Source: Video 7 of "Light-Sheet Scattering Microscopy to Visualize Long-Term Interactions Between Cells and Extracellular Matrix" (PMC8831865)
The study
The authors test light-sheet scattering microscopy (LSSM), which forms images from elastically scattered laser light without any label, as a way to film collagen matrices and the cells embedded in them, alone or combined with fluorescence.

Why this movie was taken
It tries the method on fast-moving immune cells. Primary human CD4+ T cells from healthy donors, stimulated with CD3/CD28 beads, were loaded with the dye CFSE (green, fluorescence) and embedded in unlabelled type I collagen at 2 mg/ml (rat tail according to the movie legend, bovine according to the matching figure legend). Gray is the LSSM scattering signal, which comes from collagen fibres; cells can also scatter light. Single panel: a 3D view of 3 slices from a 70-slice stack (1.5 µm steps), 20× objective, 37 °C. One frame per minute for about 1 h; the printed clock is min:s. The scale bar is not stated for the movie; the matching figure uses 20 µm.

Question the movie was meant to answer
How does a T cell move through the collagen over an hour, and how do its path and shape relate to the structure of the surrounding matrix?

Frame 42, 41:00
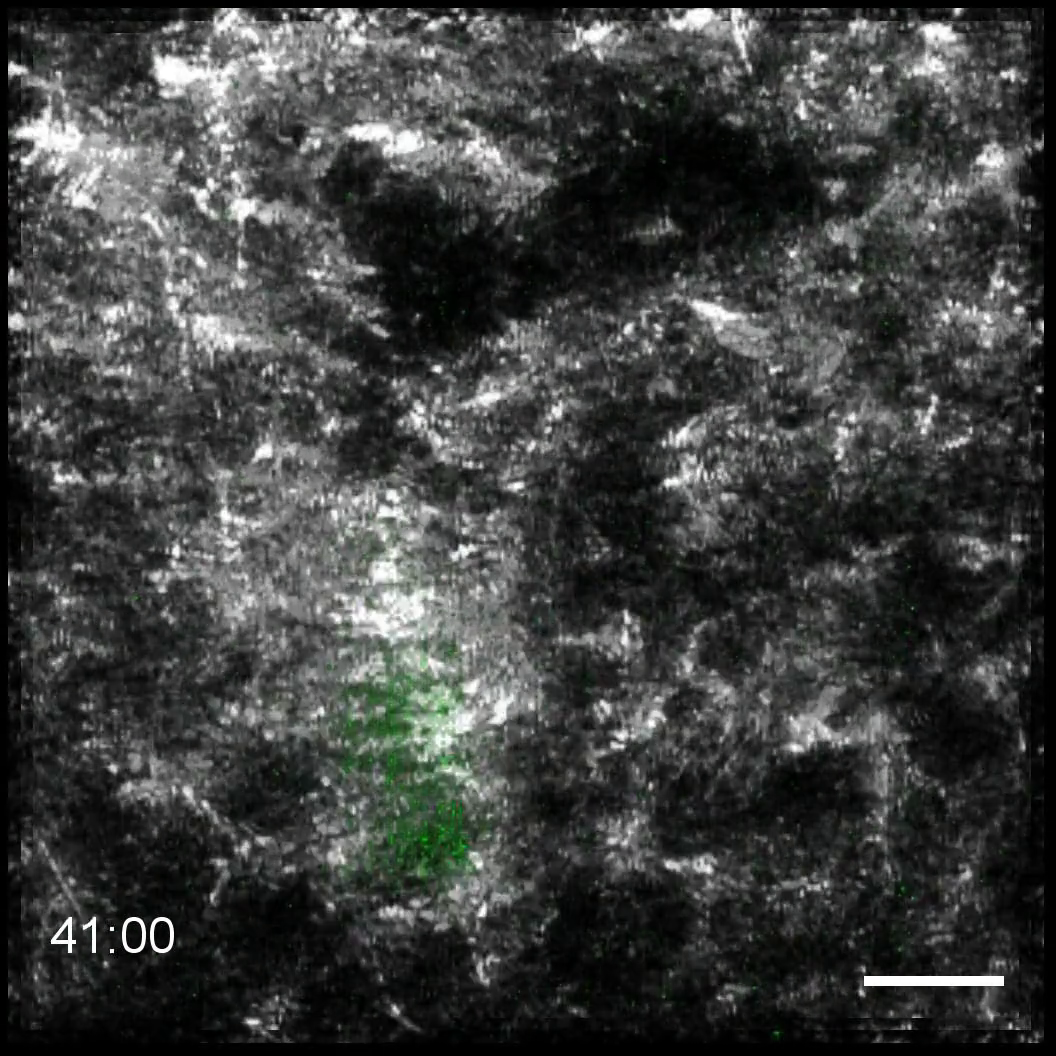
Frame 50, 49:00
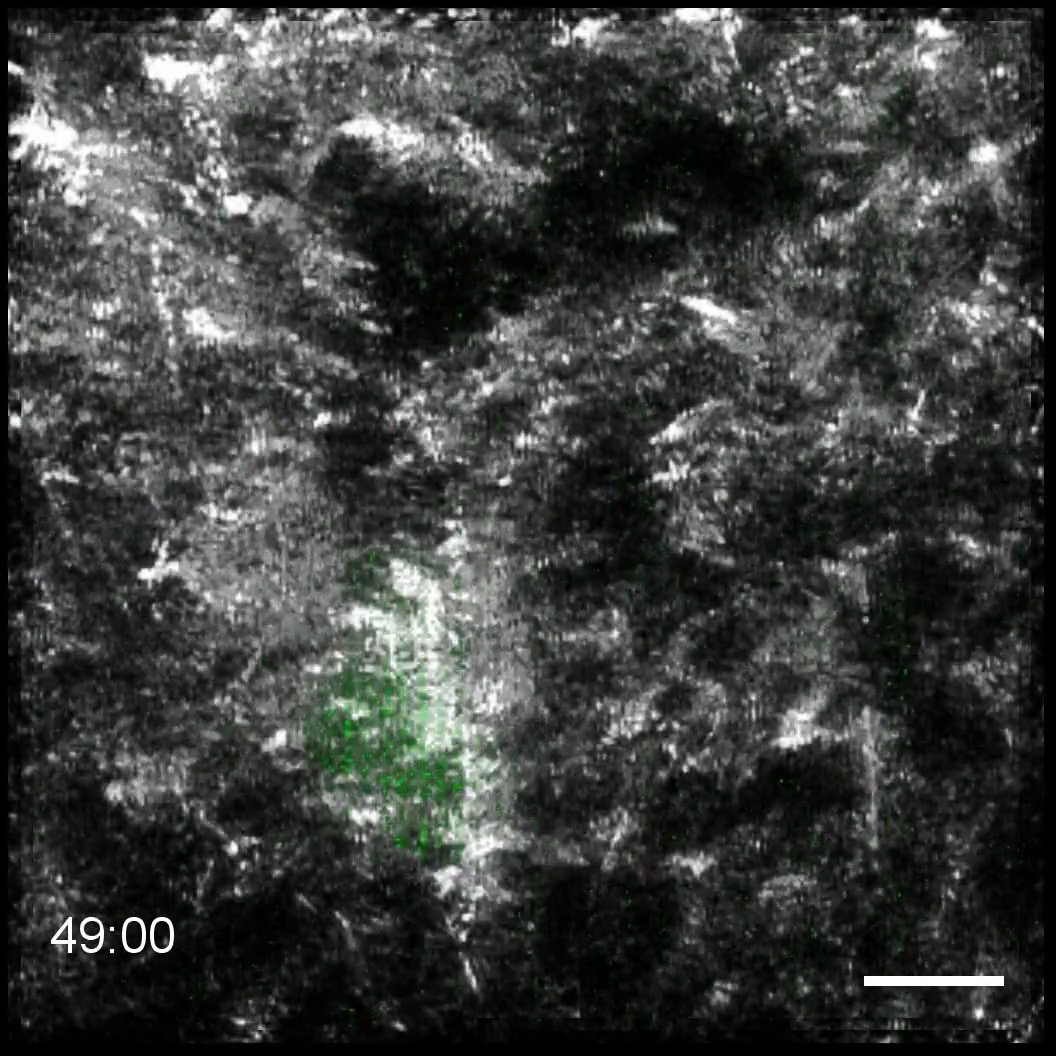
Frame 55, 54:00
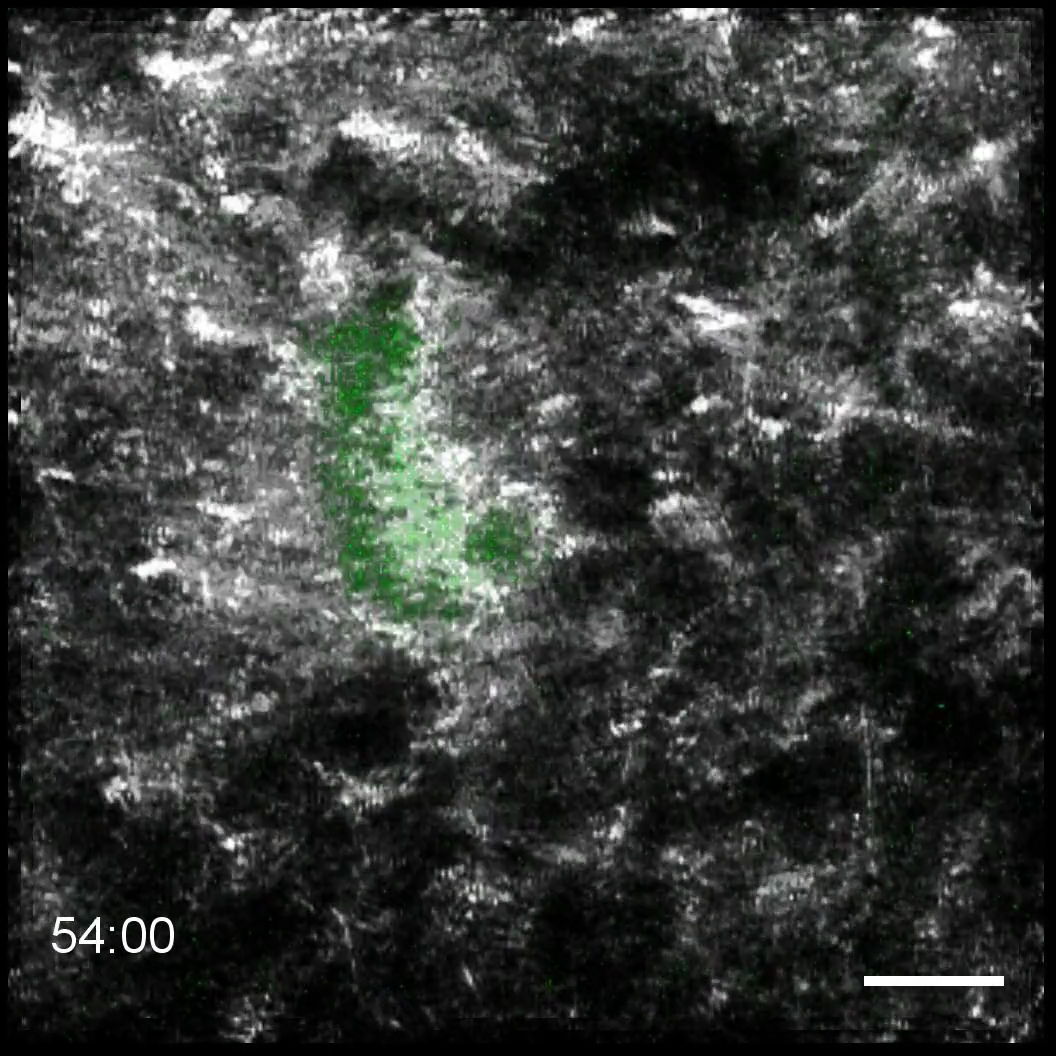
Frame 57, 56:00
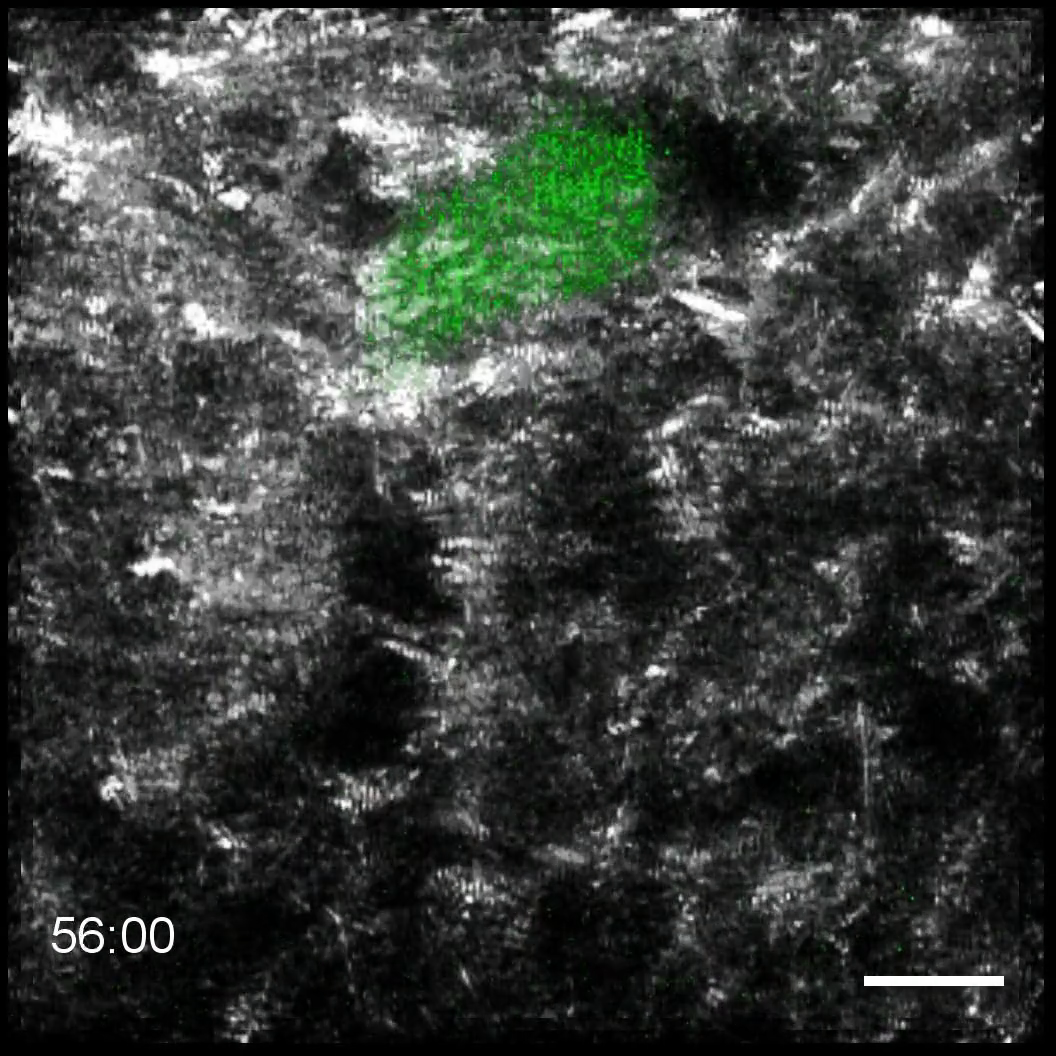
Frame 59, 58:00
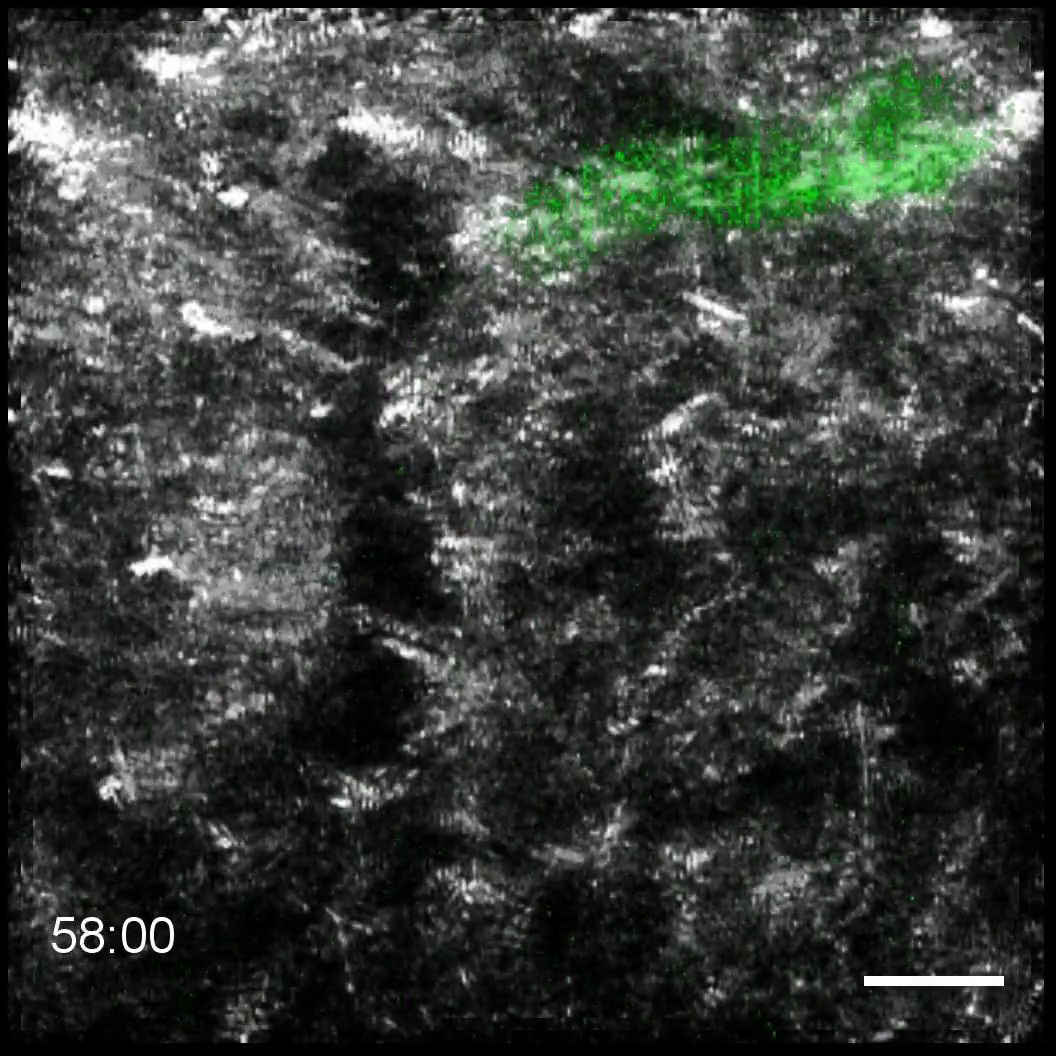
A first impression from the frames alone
The waist forms at about the same matrix site on both passages, where a strand remains across the emptied channel. Seen: the strongly scattering, CFSE-poor waist at 37:00 to 38:00 and the gap between CFSE lobes at 50:00 to 52:00 lie at nearly the same place. From 55:00 to 59:00 a bright strand separates two dark pockets at about that level. Inference: a fixed collagen constriction that the cell does not remove may set the hourglass, so the waist would be imposed by the matrix and not only by a travelling contraction or a lagging nucleus. Alternatively the strand lies over the cell and hides its dye. Neither option was considered in the notes.

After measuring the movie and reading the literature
T cell waisted twice near one collagen site
One T cell crawling down a side channel in collagen and back out showed an hourglass waist near the same spot in both directions, and the tunnel was narrow there after it left, although a second narrow stretch of the tunnel gave no waist.

Limits first. This is one cell passing one site twice. There is no z-stack, nuclear dye or unmerged dye channel, so neither the strand's depth nor the force behind the waist can be tested. A narrow channel does not by itself predict a waist: another stretch of the same tunnel, at y 440-510, is about as narrow, yet the cell showed no waist there in 7 of 7 straddling frames.

The cell leaves its chamber at about 34 min, goes down a side route, stays about ten minutes at its end and returns at 50-56 min. After registration on flanking fibres (agreement 1-4 px), the waist lies at y 611-638 going out and 637-664 coming back in seven straddling frames. It spreads 18 px relative to the matrix and 51 px relative to the cell, with slope -0.20 on cell position. Keeping frames 42 and 50, where nearly all the cell is past the site, reverses this. A rule applied to every frame selects nine: the lowest dye is at y 620-640 in six, at the window edge in three, and all nine have at least a local dip there. The rule favours a dip in that region, so this is support, not proof. Frames with the body wholly above the site lack the waist.

Much of the contrast is display, because gray covers green. At equal gray the dye is still about halved in four of seven frames; one more rests on 16 pixels, one is weak and one untestable. After exit the lumen dips to 25-45 px at this site, against about 90-115 px just above and below. Before entry it was locally narrow there, but narrower still at y 540.

My reading is that a fixed feature of the matrix sets this waist (about 0.6, inferred). That the visible strand is that feature is weaker (about 0.25): it is stable at 56-59 min, differs from the bar at 54-55 min, and cannot be traced before entry beyond chance.

Movie 8 is compatible but cannot decide, because that cell's rear barely moves while it is waisted. Movie 10 is too coarse.

The paper has part of this: it marks the narrower segment and says the cell expanded it, and Figure 3D draws a neck at about this place. It does not report the repeated waist or the neck left behind. Supplementary Figure 2B, on another cell, could not be opened. The same lab had described hourglass nuclei in T cells in confined collagen. What remains new is one example of the shape recurring at one site in both directions, not a mechanism.

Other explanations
(1) Display masking by a bright fibre over an unpinched cell. For: the merge hides green under gray and the waist has few dark pixels. Against: dye about halved at equal gray in 4 of 7 frames, with 1 more on 16 pixels, 1 weak, 1 untestable; lumen narrow there after exit. It exaggerates the waist; as main cause about 0.17. Out-of-plane scatter dimming the dye belongs here and is not excluded.
(2) Cell-made contraction or lagging nucleus. For: hourglass nuclei are usual in migrating T cells; the upper narrow stretch gave no waist (0 of 7); the nine-frame automatic set gives slopes of 0.55-1.00. Against: same site in both directions; slope -0.20 in the seven-frame set. As main cause about 0.15. A nucleus squeezed at the neck fits the best explanation too.
(3) The cell creates the neck by rearranging fibres. For: strand differs before, at 55-56 and after. Against: some narrowing near y 620 before entry, though y 540 was narrower then. About 0.08.
(4) Drift or registration: drift of about 50 px between f31 and f60, but four regions agree within 1-4 px; rejected.

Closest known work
Nearest: PMC8416057 (opened), same lab: human CTL nuclei take an hourglass shape in collagen, more often and with thinner necks at higher density, 'very likely through confined spaces'. Same: hourglass T cells attributed to the matrix. Left as new: one site seen to carry the waist in both directions, in one cell; in the passages read the neck is not tied to a matrix site.
PMC8831865 (source, opened): same cell; narrow segment and expansion stated; no fixed-waist or return analysis.
PMC12307229 (opened): dendritic cells push fibres out with a central actin pool; different cell, no return through one neck in the passages read.
PMC4796365 (opened): dendritic-cell nuclei deform at engineered constrictions and in collagen.
PMC9376816 (not opened, search abstract): nuclei indented by slender fibre-like posts.

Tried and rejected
Raw G-R as a dye map: rejected, since gray hides green; replaced by equal gray bins. Automatic waist over nine frames: reverses the comparison when frames 42 and 50 are kept. Narrow lumen as a general predictor of a waist: failed at y 440-510, 0 of 7 frames. Uniqueness of the neck before entry: failed, y 540 was narrower. Tracing the final strand back by template: before entry best r 0.37-0.45, inside the random-site null (median 0.39, 95th percentile 0.51); several later frames exceed the null (for example f37 0.61, f39 0.59, f41 0.59, f47 0.65, f49 0.62) but at inconsistent shifts, so continuity is not shown. My first reading of Movie 8 as a waist parked for about 24 min was too strong: before about frame 66-70 there is no second lobe. Movie 10: too coarse.

